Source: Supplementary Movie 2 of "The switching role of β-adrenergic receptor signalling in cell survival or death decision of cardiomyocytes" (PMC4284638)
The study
The authors combine a mathematical model with experiments on cultured heart muscle cells to ask how the strength of β-adrenergic stimulation, given as the drug isoproterenol, affects cell survival or death.

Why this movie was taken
It is the control of a live-imaging death assay; companion movies show cells given hydrogen peroxide or ionomycin to induce death, with or without isoproterenol beforehand. Filmed are ventricular muscle cells freshly isolated from adult male Sprague-Dawley rats, plated on laminin in M199 medium at 37 °C. Single panel, greyscale transmitted light, no fluorescent marker, automated microscope (IN Cell Analyzer 1000). The frames are labelled "Control". In this assay survival is scored by counting rod-shaped cells with intact sarcomeric structure. Timing is unsure: the caption says 5 h at 5 min intervals, the methods 10 min intervals for 5 h, but the printed clock runs from 0:00 to 11:00 (probably h:min, about 10 min per frame). No scale bar.

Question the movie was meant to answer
How do the shape and internal structure of untreated heart muscle cells behave over the recording?

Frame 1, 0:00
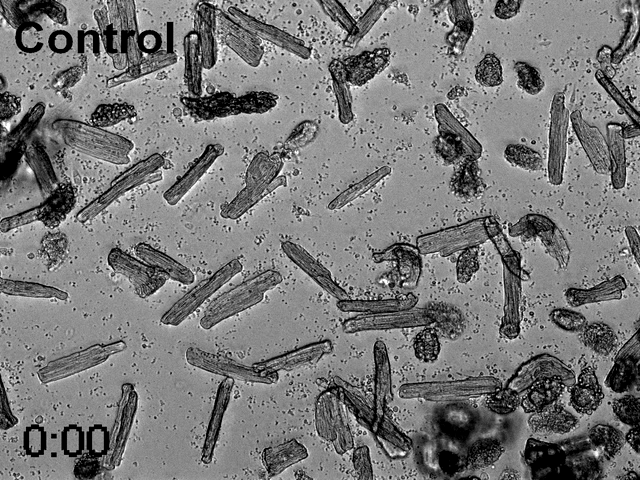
These are ventricular muscle cells separated from an adult rat heart, and most are still at rest with their contractile machinery in order. Each living cell is packed with parallel myofibrils, chains of sarcomeres with rows of mitochondria between them. It stays long only while ATP lets myosin release actin and while pumps and exchangers keep resting calcium low. If ATP runs out the filaments lock in rigor, and if calcium floods in they contract without relaxing; either way the rod collapses, so shape is a readout of energy and calcium balance.

β-adrenergic signalling acts on this balance by raising cAMP and calcium cycling, and can favour survival or death depending on its strength. Here the cells get no death-inducing drug, so the movie measures background loss.

At the start, most cells are straight rods with sharp edges, lengthwise striation and often stepped ends, where intercalated discs probably once joined them to neighbours. A minority are already short, dark and knobbly or rounded, the look of hypercontracted cells, most likely injured during enzymatic isolation when calcium was restored. Fine granules between cells are probably debris from broken ones. One frame cannot show beating, and cross-striations are barely resolved, so sarcomere integrity is inferred mainly from the rod shape.

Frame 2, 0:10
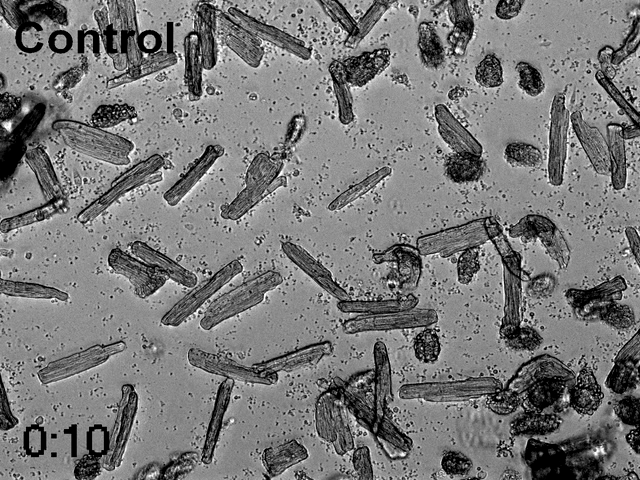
The intact myocytes hold their rod shape and their positions, so over these ten minutes energy supply and resting calcium control appear to be holding. I can find no rod that shortened or rounded up.

What moves is mainly the already collapsed population. The dark, knobbly pair in the upper part of the field and several rounded cells have left their places, while others have arrived, including one now against the foot of the long upright rod. One blurred round cell, lying above the focal plane, has drifted off a rod's end and uncovered a normal, square tip.

The difference is probably adhesion: living rods grip laminin through integrins, whereas many hypercontracted cells have little hold and are carried by currents or stage movement. Rounded cells appearing here are therefore newcomers, not fresh deaths, and background loss must be judged by following individual rods rather than counting round cells.

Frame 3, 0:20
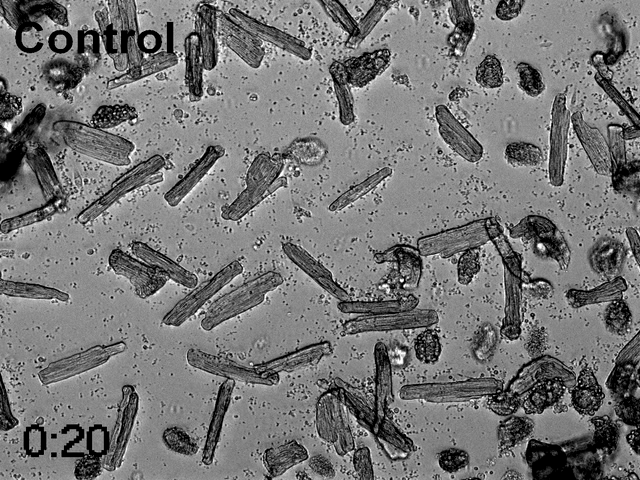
The attached rods are still holding their resting length and outline, so twenty minutes in, I can find no rod that has gone into contracture. Their calcium and ATP control is probably still adequate, though unchanged shape cannot show how much reserve each cell has.

The traffic is again among collapsed cells, and it supports the weak-adhesion reading. The rounded cell sitting on one rod's lower end has gone, revealing a complete, smooth tip. Another has left the foot of the long upright rod, whose blunt, knobbly end was already there, while a dark mass now covers the foot of a rod near the right edge. Several newcomers are blurred, so they lie above the attached layer and are probably still drifting or settling.

Not every collapsed cell is loose: several granular, rounded ones have kept their places. They may have stuck down after collapsing, or attached first and contracted later; these frames cannot tell which.

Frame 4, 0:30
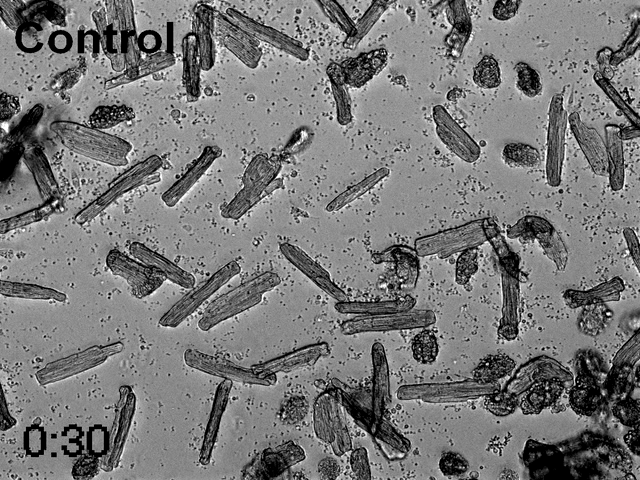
The attached myocytes are still keeping relaxed length, with no rod shortening or rounding up, so half an hour without a death stimulus has produced no contracture that I can find. The dark mass at the foot of the rod near the right edge has gone, and the rod beneath is full length with a squared end, so that cell was only covered, not collapsing. Likewise, a rounded body has left the inner side of the curled cell beside the long upright rod, showing a bent cell with lengthwise striation and a tapering tail; bending is not the same as hypercontraction, though its health is uncertain.

Collapsed cells continue to be exchanged: several have left the space around the upright rod, and another now lies against the horizontal rod below it. The pale round body at the end of the stepped clump near the centre now looks narrow. It may have turned while tethered, or been replaced; ten-minute sampling cannot separate these.

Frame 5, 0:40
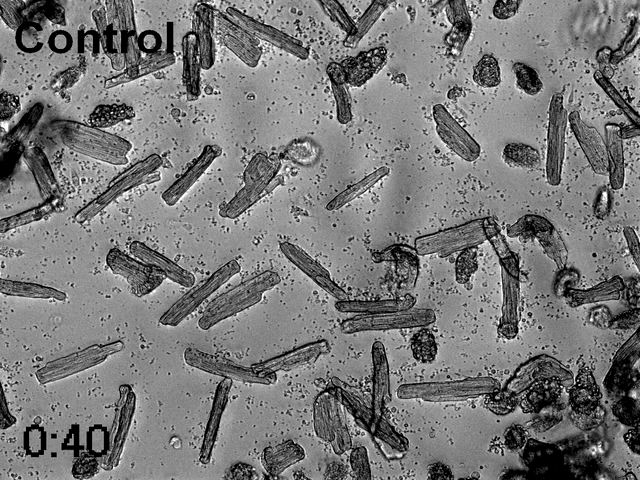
The attached myocytes are still relaxed: I can follow the rods one by one and find none that shortened or rounded up, so without a death stimulus ATP supply and calcium control are probably still adequate at forty minutes. The granular cell lying over the horizontal rod in the lower right has left, and the rod's uncovered end is full width and striated, so contact with a collapsed neighbour did not visibly injure it. Near the bottom edge, a dark body has also moved off a short, blocky cell that keeps its lengthwise striation. This cell may be a partly shortened myocyte or a fragment, but its shortness is not a new event.

The pale body at the end of the stepped clump is broad again in the same place. That favours one tethered, flattened cell or remnant turning in the medium over replacement, without proving it. A curled body now touching the waisted cell near the right edge is another arrival, and the waisted cell itself has not shortened.

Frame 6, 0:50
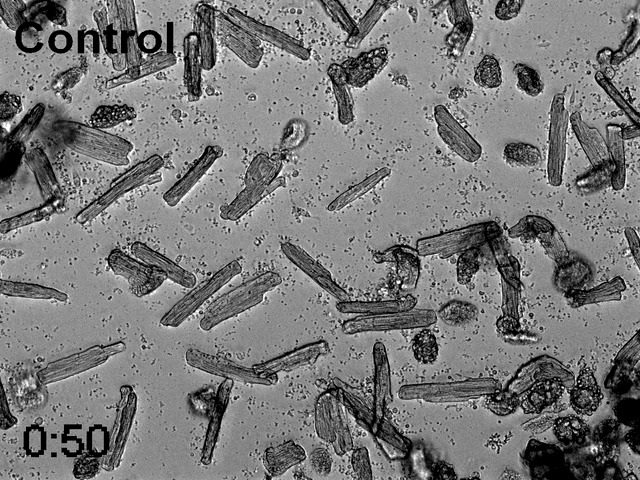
The attached myocytes mostly hold relaxed length at fifty minutes, and none has collapsed. The one doubtful case is the left member of the short pair left of centre, whose lower end may have drawn in by about 5 percent since the start; its striation persists, so this could be a first slight failure of relaxation or only a small tilt. The waisted cell near the right edge is clearer: the dark cell against its outer end has left, exposing a full-width, squared end with lengthwise striation. Its inner end is now overlain by a blurred round cell in place of the curled body, either a newcomer or the same body turned over.

Collapsed cells keep arriving from the medium, one settling beside the end of the paired horizontal rods and another, out of focus, over the feet of two rods near the upper right. These are probably poorly attached cells carried in, since no rod disappeared where they appeared. The pale body on the stepped clump is narrow again at its attachment point, further supporting a tethered remnant turning passively rather than successive cells. Fine cross-striations remain too poorly resolved to judge sarcomere order directly.

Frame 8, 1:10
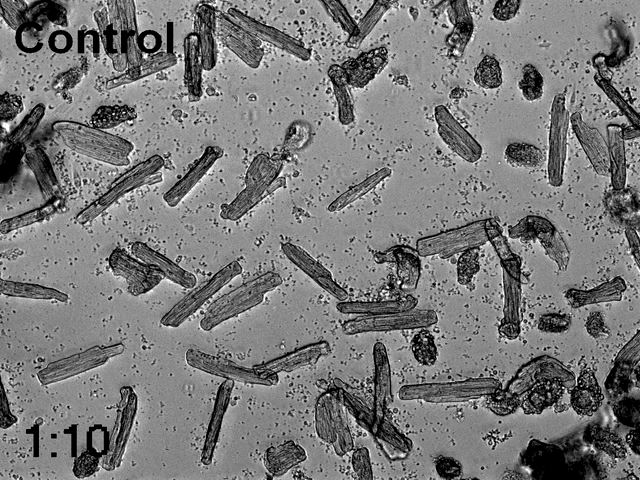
Two attached myocytes are now slowly losing their resting shape, while most others hold relaxed length at seventy minutes. The left member of the short pair left of centre has drawn its lower end in by a little under a tenth since the start, and that edge is becoming notched. The blocky cell near the bottom edge is losing its square corners. Both keep lengthwise striation and change a little from frame to frame without rebounding, so this is no twitch; a creeping rise in resting calcium or fall in ATP would fit, though shape cannot measure either.

Departing collapsed cells make other rods easier to check. The broad rod in the upper left, long shadowed at one end, shows a complete, smoothly rounded tip. The waisted cell is fully exposed: its inner end is knobbly but it has kept its length, so any damage there may predate the recording. Two granular cells have appeared between it and the upright rod, where no rod was lost, so they are newcomers.

The pale body on the stepped clump narrowed, then broadened again, more evidence of a tethered remnant turning. An elongated cell in the upper right corner has also swung out of focus while apparently staying joined to its neighbour, probably held at one end only.

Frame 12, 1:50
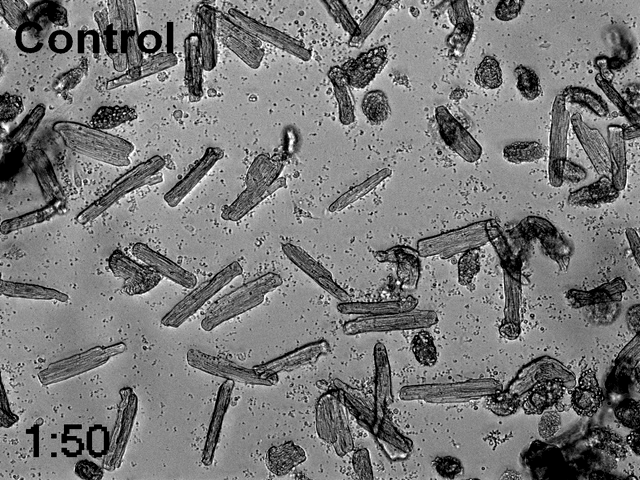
Two attached myocytes continue to contract in place nearly two hours in. The left member of the short pair left of centre has lost about a seventh of its starting length and its lower half is folding into a notched, granular lobe. The blocky cell near the bottom edge has rounded corners and less orderly striation. Their changes are cumulative and unshared by adjacent rods, so each cell is probably losing its own calcium or energy balance. The other rods I can follow stay at relaxed length.

Two further cells look darker but are probably only shaded. The stepped rod in the upper right has a dark middle, and the curled cell beside the long upright rod has a blurred, mottled body. Both were clear ten minutes earlier, and their outlines persist, so unfocused bodies probably lie over them. A similar shadow crossed the upright rod's shaft and left it intact.

The blurred mass over the feet of the upper-right pair moved away, exposing complete ends before other collapsed cells arrived around them. The two granular newcomers near the waisted cell have gone, supporting weak adhesion. Collapsed bodies now partly cover several rods, so a single-frame count could misjudge survival.

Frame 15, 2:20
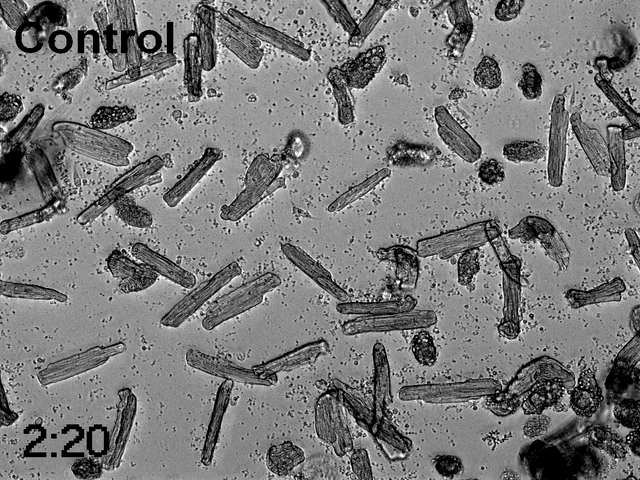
The two contracting myocytes are moving from shortening to disorder. The left member of the short pair has lost about a fifth of its length and its lower half is now granular, while the blocky cell near the bottom edge is nearly round. Gradual loss of striation after gradual shortening suggests myofibrils pulled out of register by sustained contraction. In the knobbly upper-centre pair, the slender lower member is beginning to bend. Most other rods stay relaxed after 2 h 20 min.

The two darkened cells pass the shading test: the stepped rod in the upper right is evenly striated again, and the curled cell by the upright rod has its mottling cleared and its tapering tail intact. The collapsed and curled cells around the upper-right rods have also gone, leaving full-length rods, and the waisted cell is uncovered and unshortened.

At 2:00 a slender, hooked elongated cell lay across the feet of two rods left of centre, and it was gone ten minutes later, so weak adhesion is not confined to rounded cells. A granular round cell has newly arrived beneath the stepped rod, where no rod was lost. The oval granular cell nearby broadened and narrowed in place, probably rocking while tethered.

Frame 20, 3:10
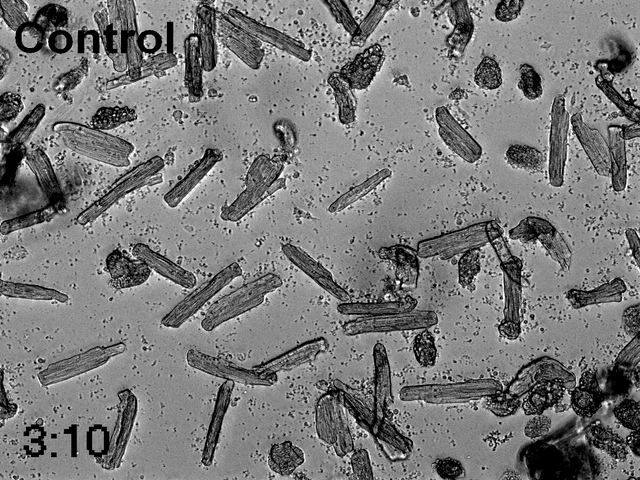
At least one attached myocyte has now largely collapsed where it sits. The left member of the short pair left of centre lost most of its lengthwise striation by about 3:00 and is some 30 percent shorter, folded into a granular mass against its intact neighbour. The blocky cell near the bottom edge is round. Both were followed frame by frame, so these are local losses rather than newcomers, probably contracture that was no longer reversible. The slender upper-centre cell is more bent and its striation less regular, and the short rod left of centre has shortened by about 5 percent at its knobbed end. Most other rods hold their length, though a blurred dark mass over the rods at the left edge makes those hard to judge.

The granular cells under the long rod left of centre and beneath the stepped rod had both gone within ten minutes, so they had never attached firmly. Later a rounded cell lay over the curled cell's tapering tail at 2:50, had shifted beside it by 3:00 and was gone at 3:10. The tail was unaltered, so brief contact did no visible harm.

The oval granular cell again changed width and tilt in place, probably passive rocking while tethered rather than contraction.

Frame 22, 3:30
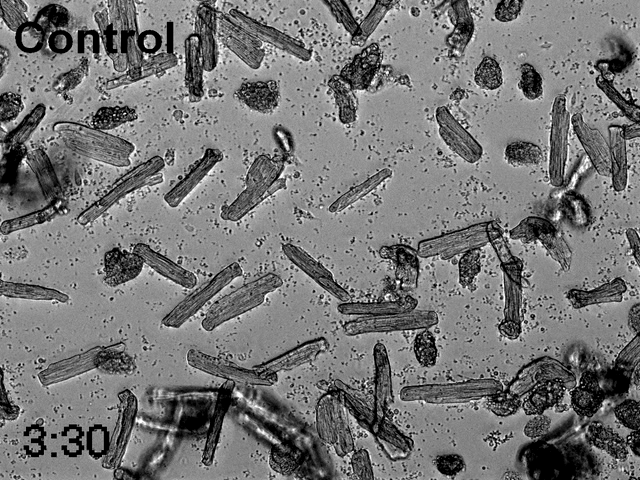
The collapsing cell left of centre is now drawing clear of its neighbour: over twenty minutes its lower edge has pulled up into a compact granular lump, while the rod beside it stays full length and striated. Contracture is therefore destroying one cell without visibly harming the one touching it. The blocky cell near the bottom edge was round at 3:20 and is partly covered now. Most other rods remain at or near relaxed length.

A large aggregate of elongated cells has come in from the medium within the last ten minutes and lies, out of focus, across the lower left. Its long, parallel edges suggest myocytes still joined after incomplete dissociation, so elongated cells can also float. The slender rod it crosses stays sharp and full length.

A granular collapsed cell now covers the narrow end of the stepped rod just above. That end was complete at 3:20, so this is a newcomer rather than local collapse. Another has settled in previously empty space in the upper left. A rounded cell lodged between the upper-right rods at 3:20 was gone by 3:30, while blurred bodies still overlie the foot of one rod. The oval granular cell tilted and then returned, consistent with passive rocking while tethered.

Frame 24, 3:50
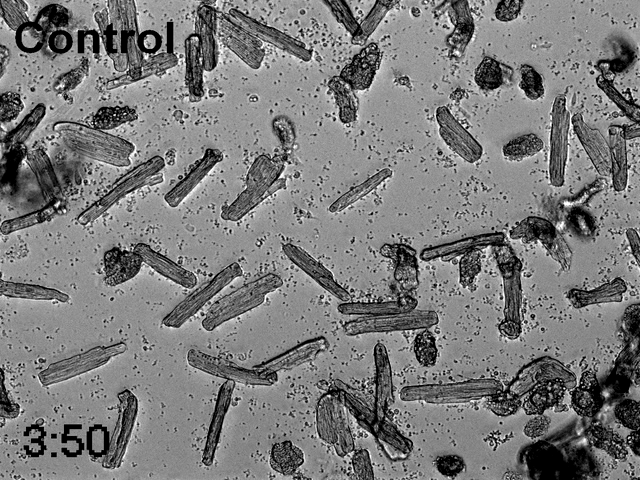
The first abrupt contracture of an attached myocyte appears now. The upper part of the long upright rod, apparently a separate cell overlapping the lower one, was still a long, pale, striated segment at 3:40. By 3:50 it has lost about half its visible length and is a mottled stub above the lower rod, which keeps its length. Such a rapid collapse would fit calcium overload or rigor after ATP loss, and differs in pace from the cells that have been shortening over hours. A fold out of the focal plane could look similar, so persistence matters.

The horizontal rod meeting its top became narrower and darker in the same interval without obvious shortening. Adult myocytes are flattened, so it has probably rolled onto its edge, perhaps pulled by its shrinking neighbour.

The collapsed cell left of centre keeps compacting into a granular lump, and the slender upper-centre cell is now shorter and thicker. Most other rods stay near relaxed length. The elongated-cell aggregate left by 3:40, as did the granular cell on the stepped rod, whose narrow end is intact. Another collapsed cell touched the slender rod near the centre only at 3:40, leaving it unaltered.

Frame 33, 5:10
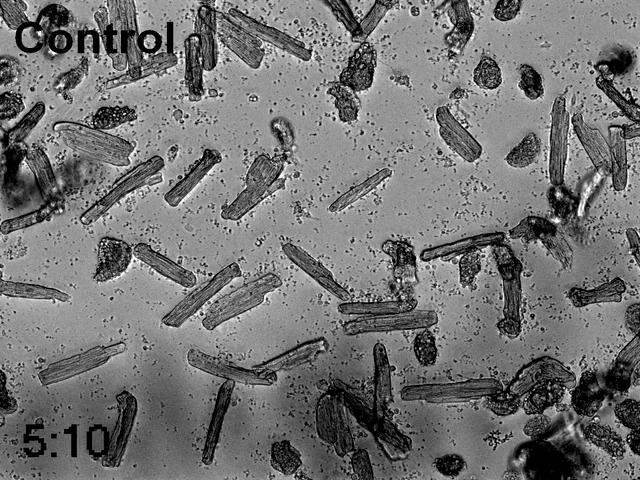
The abrupt contracture persists. The upper segment of the long upright rod is still a short, mottled stub after 80 minutes, so lasting calcium overload or rigor now looks likely, though a tethered fold is not excluded. The rod below keeps nearly all its length, and the horizontal rod meeting it stays narrow but long. The curled cell nearby has a persistently dark bend with a striated tail, so simple shading is less certain and local injury is possible.

Slower losses advance elsewhere. The collapsed member of the pair left of centre became a half-round granular cell by about 4:40 and has separated from its neighbour. The slender member of the upper-centre pair is a thick stub that has lost most of its striation, so it has contracted rather than merely turned. The already U-shaped cell above the paired horizontal rods is crumpling. The waisted cell and the short rod left of centre have lost roughly 6 to 9 percent of their starting length while staying striated.

Many other rods remain relaxed. A loose aggregate crossed the upper-right rods around 4:00 and left them full length. A round body and a bright elongated one stayed at a rod's foot, probably tethered. The oval granular cell again turned in place.

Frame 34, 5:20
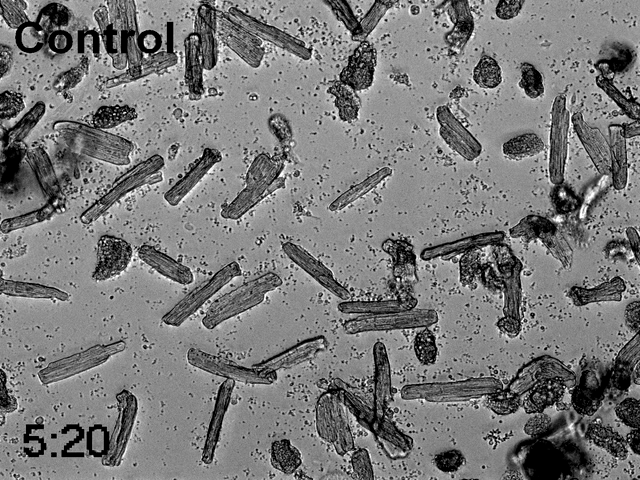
One attached myocyte shortens quickly: the rod beside the half-round granular cell at left has lost at least a tenth of its length and looks slightly broader. Both ends have drawn inward while its edges and lengthwise striation remain clear, and its neighbours did not shorten, so focus or stage drift is unlikely to explain it. Its myofibrils have probably pulled the ends together as sarcomeres shortened. That could be a spontaneous calcium-driven twitch caught in this frame, or the start of sustained contracture from rising calcium or failing ATP. One frame cannot separate these; relengthening would favour a twitch, while further shortening would point to injury.

No other rod changes visibly in these ten minutes, and the cells that have been shortening slowly move too little to see over one interval. A collapsed cell has arrived between the upright rod and the granular cell beside it, partly hiding the contracted stub, so the extra dark material is not new evidence of damage there. The lower member of the knobbly upper-centre pair keeps its stubby shape, and the oval granular cell has turned again.

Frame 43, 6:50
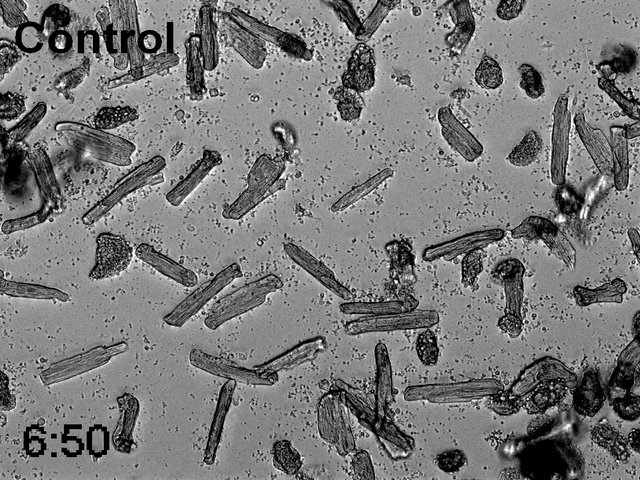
A second attached myocyte contracts abruptly. The upright rod near the lower left had already lost about 15 percent of its starting length by slow steps, then lost about a fifth of the rest between 6:30 and 6:40, its lower end drawn up into a knob and its middle waisted. It has not relengthened at 6:50. Uneven myofibril shortening fits local calcium overload or rigor; slow shortening beforehand suggests its relaxation was failing before it gave way.

By contrast, the rod beside the half-round granular cell had regained its length by 5:30, and a broad cell in the bottom cluster shortened at 6:10 and was long again at 6:20. In cultured mouse myocytes, return to original length is what separates spontaneous contraction from hypercontracture (PMC4760411), so these were probably twitches and their myosin could still release actin.

The contracted segment above the long upright rod collapsed into a dark, rounded cap between 5:50 and 6:00, breaking contact with the horizontal rod. That rod looks broader by 6:10, as if released and settled flat, which supports the pulling idea. The lower upright cell is drawing up slightly at its knobbly foot. The broad rod beside the long diagonal rod near the top has begun to draw in its upper end. A dark granular cell over the diagonal rod's tip is probably a newcomer.

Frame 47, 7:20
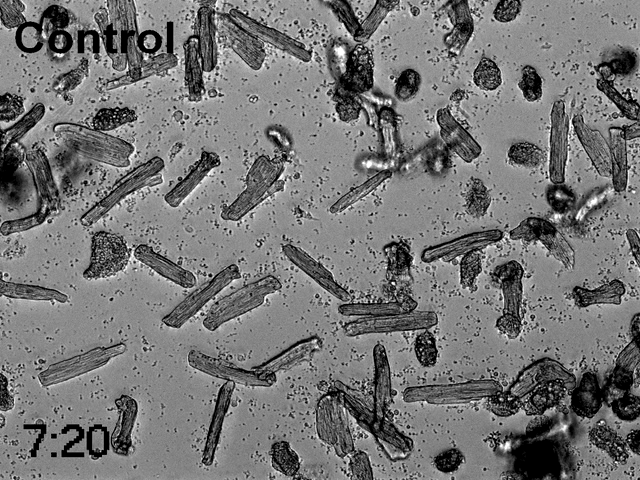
Another attached myocyte begins to shorten: the left-hand member of the upper-right rods kept its length for seven hours, but since about 7:10 both ends have drawn in, a loss of roughly 7 percent by 7:20. Its edges and striation remain, so a twitch or slow failure of relaxation could each explain it, and persistence will tell.

The upright rod near the lower left stays contracted. Its waisted, knob-ended shape is little changed after 40 minutes, so its myofibrils are probably held short by rigor or sustained high calcium, not by a powerful twitch. The rod beside the half-round granular cell keeps its recovered length. Below the dark cap on the long upright rod, the knobbly foot of the lower cell is becoming larger and more granular, so that cell is probably being lost too, from its far end rather than from the cap.

The granular cell over the top-left rod had gone by 7:00, leaving that rod full length. By 7:20 a loose, out-of-focus aggregate with elongated parts has come in beside the knobbly upper-centre pair, overlying rod ends nearby. Two granular cells appear in previously empty space, so they are arrivals, not fresh deaths. The oval granular cell has turned again in place.

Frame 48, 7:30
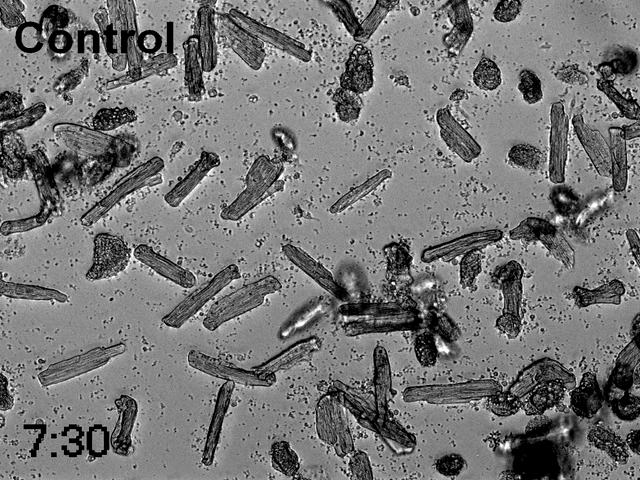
The attached myocytes show no new abrupt contracture that I can find in these ten minutes, and the cells exposed when the aggregate left the upper-centre pair have come through unharmed. The slender rod and the stepped rod it overlay are both striated, with complete ends, so they survived the contact.

A similar loose aggregate now lies over the paired horizontal rods near the centre. It may be the same one carried along, but ten-minute sampling cannot show that. The pair look darker, and the lower rod's far end is hidden, so its length cannot be judged yet. Granular, partly blurred cells also cover one end of the broad upper-left rod. At the left edge, a rod lies at a shallower angle, as if it had pivoted while loosely held.

Both granular newcomers of 7:20 have gone, again fitting weak adhesion. The left-hand upper-right rod has not relengthened, which argues against a brief twitch there. The upright rod near the lower left and the dark cap keep their contracted shapes, consistent with lasting contracture.

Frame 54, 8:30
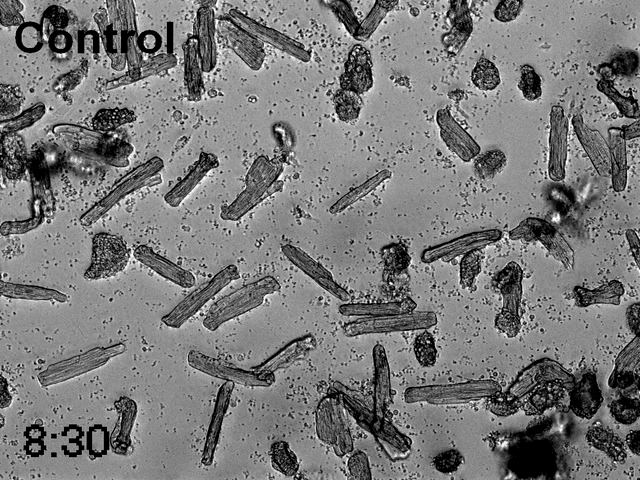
The left-hand member of the upper-right rods is steadily losing relaxed length. Both ends keep drawing in, leaving it about 17 percent shorter than before the change began, with no rebound in any frame. Its edges and striation persist, so its sarcomeres are probably held partly shortened by rising resting calcium or failing relaxation rather than collapsing at once.

Other losses are also progressive. Below the dark cap, the lower upright cell's granular foot has spread up its shaft, leaving a narrow striated neck. At the left edge the pivoted rod has bent sharply at its inner end. The waisted cell and the short rod left of centre are about 16 to 18 percent below their starting length. By contrast, the slender rod near the centre and the paired horizontal rods are long and striated; the aggregate over the pair left within ten minutes, so their darkening was shading.

The oval granular cell, which had turned in place for hours, moved between 7:50 and 8:00 to the foot of the neighbouring broad rod and was still there at 8:30. Its tether has slipped, broken or swung round. The two bodies tethered at another rod's foot turned at 8:30. The upright rod at lower left stays contracted.

